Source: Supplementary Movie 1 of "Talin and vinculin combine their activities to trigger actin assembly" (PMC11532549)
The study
The authors use purified talin and vinculin mutants that bind each other constitutively, and test in vitro and in cells how they act, alone and together, on actin filaments.

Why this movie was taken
It shows single actin filaments in vitro by TIRF microscopy; there are no cells. Only actin is fluorescent (1 µM, 5% Alexa488-labelled, shown in grey); talin and vinculin are not visible. Four panels, left to right: actin alone; actin + 2.5 µM TΔ1ΔAI; actin + 5 µM V1ab4; actin + both. TΔ1ΔAI is talin lacking its autoinhibitory region and one R1 helix, which exposes a vinculin-binding site. V1ab4 is vinculin with mutations in both head-tail autoinhibitory contacts. Buffer has 100 mM KCl, the higher of two salt levels tested; Supplementary Movie 2 has the same panel design at 25 mM KCl, so the salt level is taken from the file's caption and order, not from the frames. The printed clock runs from 0 to 790 s, about 10 s per frame. Scale bar 15 µm.

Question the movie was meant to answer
How do the number and growth of actin filaments over time compare between actin alone and actin with the talin mutant, the vinculin mutant, or both?

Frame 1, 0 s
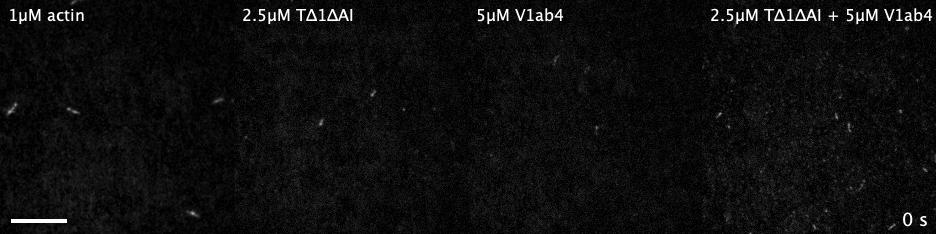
This is a minimal reconstitution of part of an integrin adhesion: purified actin, with or without its two linkers. Actin monomers first have to form a small, unstable nucleus, which is the slow step. Filaments then elongate by adding subunits, mainly at the barbed end, so filament number reports nucleation while length over time reports elongation. In cells, talin connects integrins to actin and recruits vinculin through binding sites that are normally buried, and vinculin's actin-binding tail is normally held by its head. The mutants relieve these locks, so the two proteins can bind each other without force. The experiment asks whether either one, or the pair, changes how filaments start or grow. Because only actin is labelled, any talin or vinculin action must be inferred.

Assembly has just begun in all four conditions. Actin alone has a handful of filaments about 3 µm long, so polymerization probably started a minute or two before the clock. The talin mutant has two shorter rods and a few dots, and the vinculin mutant a few faint, short filaments. Actin with both proteins already has more, mostly short or dot-like structures. That could be early nucleation, but also small actin clusters or better surface capture; whether these dots elongate will help decide.

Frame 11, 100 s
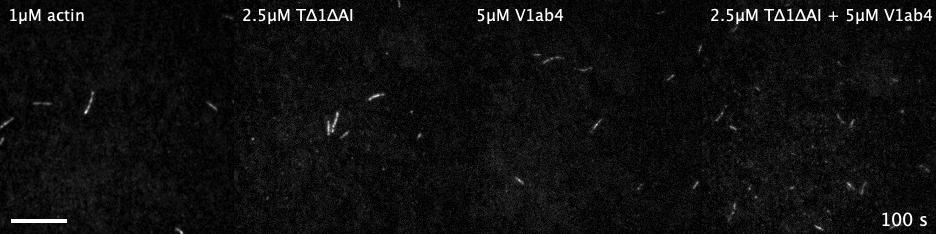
Filaments are now elongating in all four conditions, but with both proteins they already do so more slowly. One actin-alone filament roughly doubles from 3 to 6 µm in 100 s, or about 10 subunits per second, as expected for barbed-end growth near 1 µM actin. The two original filaments with the talin mutant also about double, so neither single mutant obviously blocks the growing end; those with vinculin lengthen from faint stubs to several micrometres.

Filament number is harder to read. Beside one talin-mutant filament, a neighbour about 4 µm long appears between 50 and 70 s, far too long to have grown in 20 s. It must have formed in solution and landed, so surface counts mix nucleation with capture.

With both proteins, several early dots have become short rods, so at least some were true filament seeds; others remain dots. These filaments are the most numerous but mostly short, and those that can be followed add only about 3–6 subunits per second. They also stay largely in place while an actin-alone filament swivels, perhaps because the talin–vinculin complex aids surface attachment.

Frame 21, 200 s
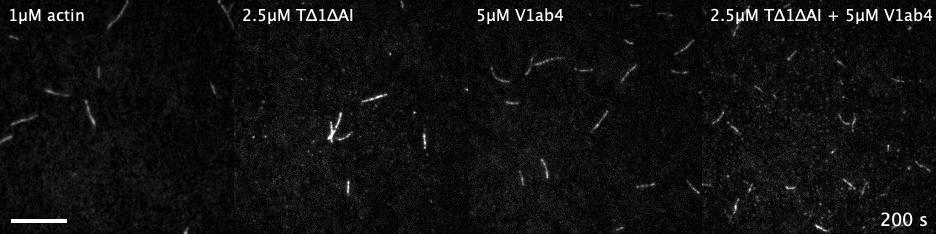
The combination makes many short actin structures that lengthen slowly. Most of its measurable filaments gain 1–2 µm in 100 s, about 4 subunits per second, and a few barely change, while an actin-alone filament goes from about 4.5 to 7 µm and filaments with either mutant gain roughly 2.5–3 µm. Talin–vinculin complexes are probably seeding actin while hindering barbed-end growth. The isolated vinculin tail can cap barbed ends in other work [PMC3635976], but surface-bound clusters could look similar. Monomer depletion seems unlikely so early. Many dots persist, yet dots also accumulate with talin alone, so they need not be products of the complex.

With talin alone, two neighbouring rods extend mainly from one end each, meet near 150 s, and by 200 s their growing ends poke out past the crossing, as expected if barbed ends grow through it; the overlap alone does not prove bundling. With vinculin alone, visible filaments roughly double to about 15 yet elongate normally. One, already about 5 µm long, appears between 180 and 200 s, so capture contributes to the count alongside any extra nucleation.

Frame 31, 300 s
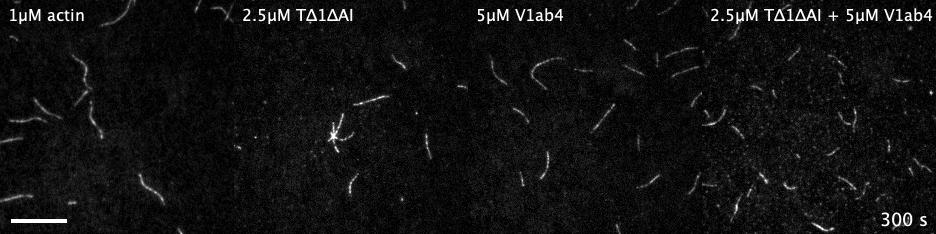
Capture and elongation now drive most of the change. Actin alone grows about as before: one filament goes from about 7 to 10–11 µm, while others arrive too long to have grown in place, one roughly 9 µm long at 240 s and another about 12 µm long at 300 s. Its filaments also bend and swivel, so they are only loosely held.

With both proteins, filaments remain the most numerous and shortest. Many gain 1–2 µm in 100 s while a few hardly change, so barbed-end growth is partly slowed rather than stopped; late-starting seeds would also keep the average short. Many dots still do not become rods.

With talin alone, a third rod's growing end reaches the crossing near 220 s, and an arm about 4 µm long now extends beyond it in line with the first rod. That filament has kept elongating through the crossing at near the control pace, so the bright hub is mainly an overlap of growing filaments. Talin could still be holding them together, which the actin signal cannot show.

Vinculin alone stays near 15 filaments, so its earlier rise in number has not continued. Two of them join end to end into one smooth hook, by annealing or by overlap.

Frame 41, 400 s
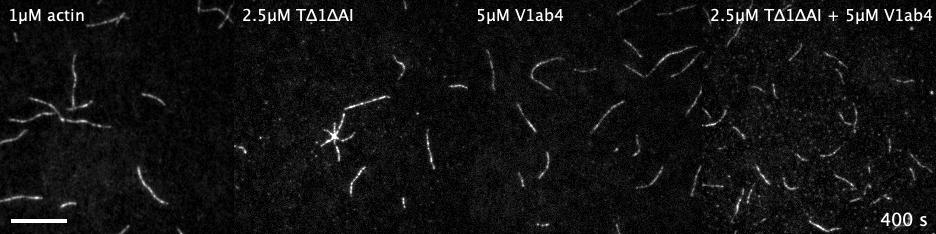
Elongation of existing filaments drives most of the change, with some new short filaments still appearing where both proteins are present. With actin alone, the filament that swings toward the cluster grows from about 10.5 to 13 µm, still near 10 subunits per second, so monomer is not yet limiting. By 400 s several filament ends meet with no linker present. Contact or overlap alone therefore cannot show crosslinking.

In the talin hub, two more arms emerge on the sides opposite the other two rods, making six in all. The three older arms stay the same length while the three newer ones lengthen. This fits three filaments crossing at one place, with static pointed ends on one side and growing barbed ends on the other; no seeding aggregate is needed. Three filaments sharing so small a spot may still be held there. A nearby rod gains 2–3 µm, mainly at the end facing the hub.

Vinculin-alone filaments also elongate. One becomes about twice as bright along its growing half, perhaps two aligned filaments, and two others touch end to side.

With both proteins, filaments remain most numerous and mostly short. One roughly doubles to about 6 µm while neighbours change little, supporting uneven slowing rather than complete capping. Most keep their positions, consistent with firmer surface attachment. Many dots persist.

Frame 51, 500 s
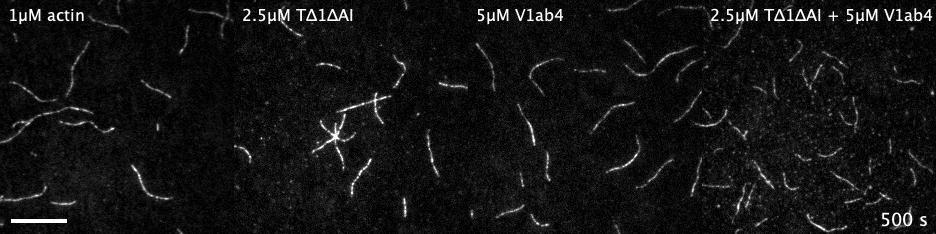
Most filaments keep elongating while new ones continue to arrive from solution. Beside the talin hub, a short segment appears at 470 s, spans about 5–6 µm at 480 s and crosses the long rod by 500 s. That first jump is far faster than polymerization, so the filament is probably settling into the thin illuminated layer; the crossing is not talin-driven branching.

The hub stays fixed, and the three arms on its far sides gain about 2–3 µm while the three original ones barely change. This again fits three filaments crossing, each growing at its barbed end on one side and nearly static at its pointed end on the other. With actin alone, the earlier junction rearranges and one filament swings clear, so that contact was transient.

Vinculin-alone filaments still elongate near the control pace, with further captures. One small filament that landed near 400 s lengthens, drifts and lines up with the tip of another, so that by 500 s the two look continuous. With both proteins, filaments remain numerous, short and mostly in place; several lengthen modestly, and many dots persist.

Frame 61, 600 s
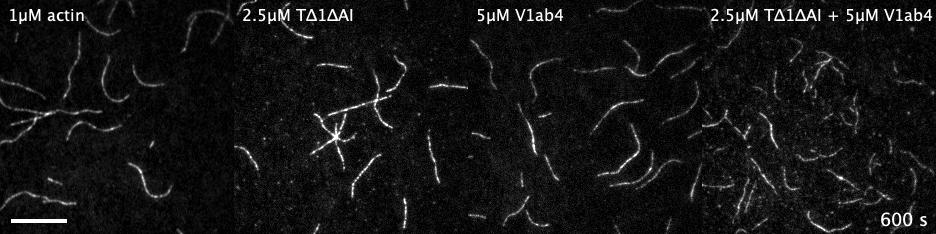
With vinculin alone, filaments now pair along their length while still growing. The two that had lined up overlap in a segment about twice as bright by 520 s; at 550 s their ends splay into two strands, showing that two filaments are present, and by 600 s the strands have closed together again. This suggests crosslinking by the exposed vinculin tail, as activated vinculin zips filaments together in other work [PMC7682986].

Actin alone shows why caution is needed. One short filament drifts and tumbles freely yet grows from about 2 to 4 µm, near 8 subunits per second, so attachment is not needed for growth. A long filament enters beside existing ones at 530 s, and their overlap brightens and lasts to 600 s, so linker-free filaments can stay aligned for over a minute. A curved filament also arrives already long.

With talin, the hub remains fixed; one arm gains about 2–2.5 µm while the others change little, and the long rod gains roughly 3 µm toward it.

With both proteins, filaments crowd and overlap, possibly crosslinked but also expected from density. One about 8–9 µm long is captured by 550 s, and another grows in place from about 9 to 13 µm, near the control pace. At least some filaments thus escape inhibition, though most remain shorter.

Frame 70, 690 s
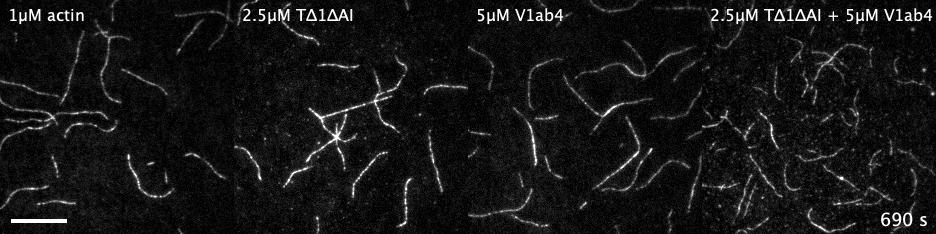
With vinculin alone, a newly captured filament touches an existing one near 620 s, and their contact then lengthens into a bright shared segment about 6 µm long by 690 s. Zippering of this kind has been seen with talin-activated vinculin, which left filament growth unchanged [PMC7682986]. It favours bundling by the exposed tail more than a passing overlap would, though vinculin itself is not visible.

With actin alone, the aligned filaments instead open into separate strands, leaving only a shared crossing point, so that side-by-side association was largely reversible. Another filament, about 12 µm long, arrives by 680 s.

Beside the talin hub, the long rod adds about 2 µm at its hub-facing end, near 10 subunits per second, and meets an arm by 660 s. The contact persists but does not by itself show talin crosslinking. Two arms lengthen outward by roughly 2 µm while the others barely change, again fitting filaments that cross with barbed ends on different sides. A separate, already long filament lands by 660 s just beyond one growing arm, making that arm look longer than it is.

With both proteins, the dense, mostly shorter filaments stay largely in place and lengthen about 1 µm on average, supporting continued but uneven slowing.

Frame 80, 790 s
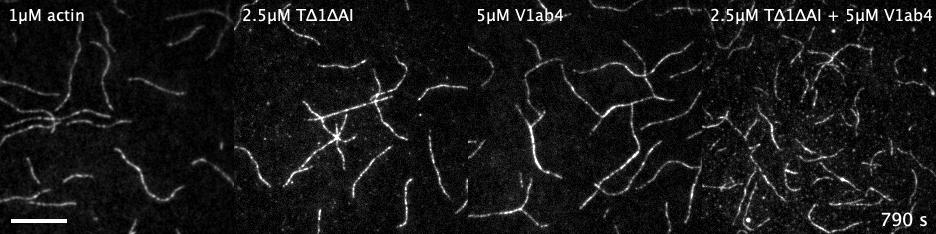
Elongation continues to the end of the movie, so actin monomer is still not exhausted. With actin alone, one loosely held filament turns almost a quarter-circle while growing from about 5.5 to 8 µm, again near 10 subunits per second. A filament tip touches a neighbour at 760 s and is free by 770 s, but the crossing left by the earlier aligned strands lasts to the end. Bare contacts can therefore be brief or persistent; here they do not close into longer overlaps.

Beside the talin hub, the long rod grows about 3 µm past the arm it had met, so that contact does not block its growing end. The hub core stays fixed.

Vinculin-alone filaments now join into a sparse mesh. Two filaments touch near 700 s, form a Y, and zip together from the contact into a bright stem about 5 µm long by 790 s. Other bright paired segments also persist while their free ends splay apart. Repeated closing of filaments side by side fits bundling by the exposed vinculin tail better than chance overlap.

With both proteins, filaments remain numerous, shorter and anchored, most gaining only about 1 µm. The pair best fits more seeding or capture plus elongation slowed to less than half, which neither mutant alone reproduces.

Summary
In this reconstitution, actin monomers slowly form nuclei, then add to filament ends, mainly the barbed ones. All four conditions begin with a few short filaments or dots at 0 s. With actin alone, most filaments elongate at about 10 subunits per second throughout, so monomer never becomes clearly limiting. Filaments also settle from solution already several micrometres long, so surface counts combine nucleation with capture. With the talin mutant, most filaments grow near the control pace; three rods grow across one another at a fixed spot from about 150 to 350 s, producing a six-armed hub. With the vinculin mutant, visible filaments rise to about 15 by 200 s and elongate near the control pace; from about 500 s they pair and zip together, giving a sparse mesh by 790 s. With both, short filaments and dots are already most numerous at 0–200 s, and filaments typically grow at only about 4 subunits per second. By 600–790 s, they are crowded, mostly shorter than in the other conditions and largely stationary. The pair thus probably seeds or captures more actin while slowing many barbed ends unevenly, although some filaments lengthen at the full rate.

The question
The movie answers largely. The pair gives the most filaments, roughly two to three times those with actin alone at 200–600 s, and the slowest growth: a median near 4 subunits per second, against about 10 for actin alone, 9 with talin and 8 with vinculin. Despite this, its total filament length ends nearly twice the control's. Neither mutant alone reproduces this. Talin alone changes number and growth little; vinculin alone shows about twice the control's filaments at 200 s, a lead that later shrinks, and mainly changes how filaments associate. Pair filaments range from nearly static to control-like, and each single mutant and actin alone also has at least one filament or end that does not grow. In Supplementary Movie 2, at lower salt, the pair again has by far the most filaments, while each mutant alone has fewer than actin alone. The present movie cannot separate nucleation from surface capture, or capping from other slowing, and it shows one field per condition.

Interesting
First, pair-treated filaments differ: many dots never elongate, most filaments are slow, and a few grow at the full rate. Temporary barbed-end capping followed by release would fit, but clusters and staggered nucleation would too, and dots also accumulate with talin alone. Confidence is moderate. The study's labelled movies show that both routes occur: actin collects on a talin–vinculin spot before a filament elongates (Supplementary Movie 5), and a short filament coated with both stays static for about 600 s, then grows (Supplementary Movie 7). Counting these events at the concentrations used here would show which dominates.

Second, the talin hub needs no aggregate. Three rods grow into one spot and out the other side, leaving three static pointed ends and three growing barbed ends. Whether talin holds the crossing is uncertain, because a linker-free crossing also lasted about 120 s. Confidence in the crossing is moderate to high, and in any talin role low. Labelled talin and counts of hubs across fields would test this.

Third, vinculin alone appears to bundle filaments: overlaps lengthen from first contact after 620 and 700 s and stay bright, whereas a linker-free overlap opened. Talin-activated vinculin zips filaments in the same way without changing their growth [PMC7682986], although a bulk assay with another deregulated vinculin found no bundling without talin [PMC7384861]. Confidence is moderate, with one field. Measuring contact lifetimes and a bundling-deficient tail mutant would test it.

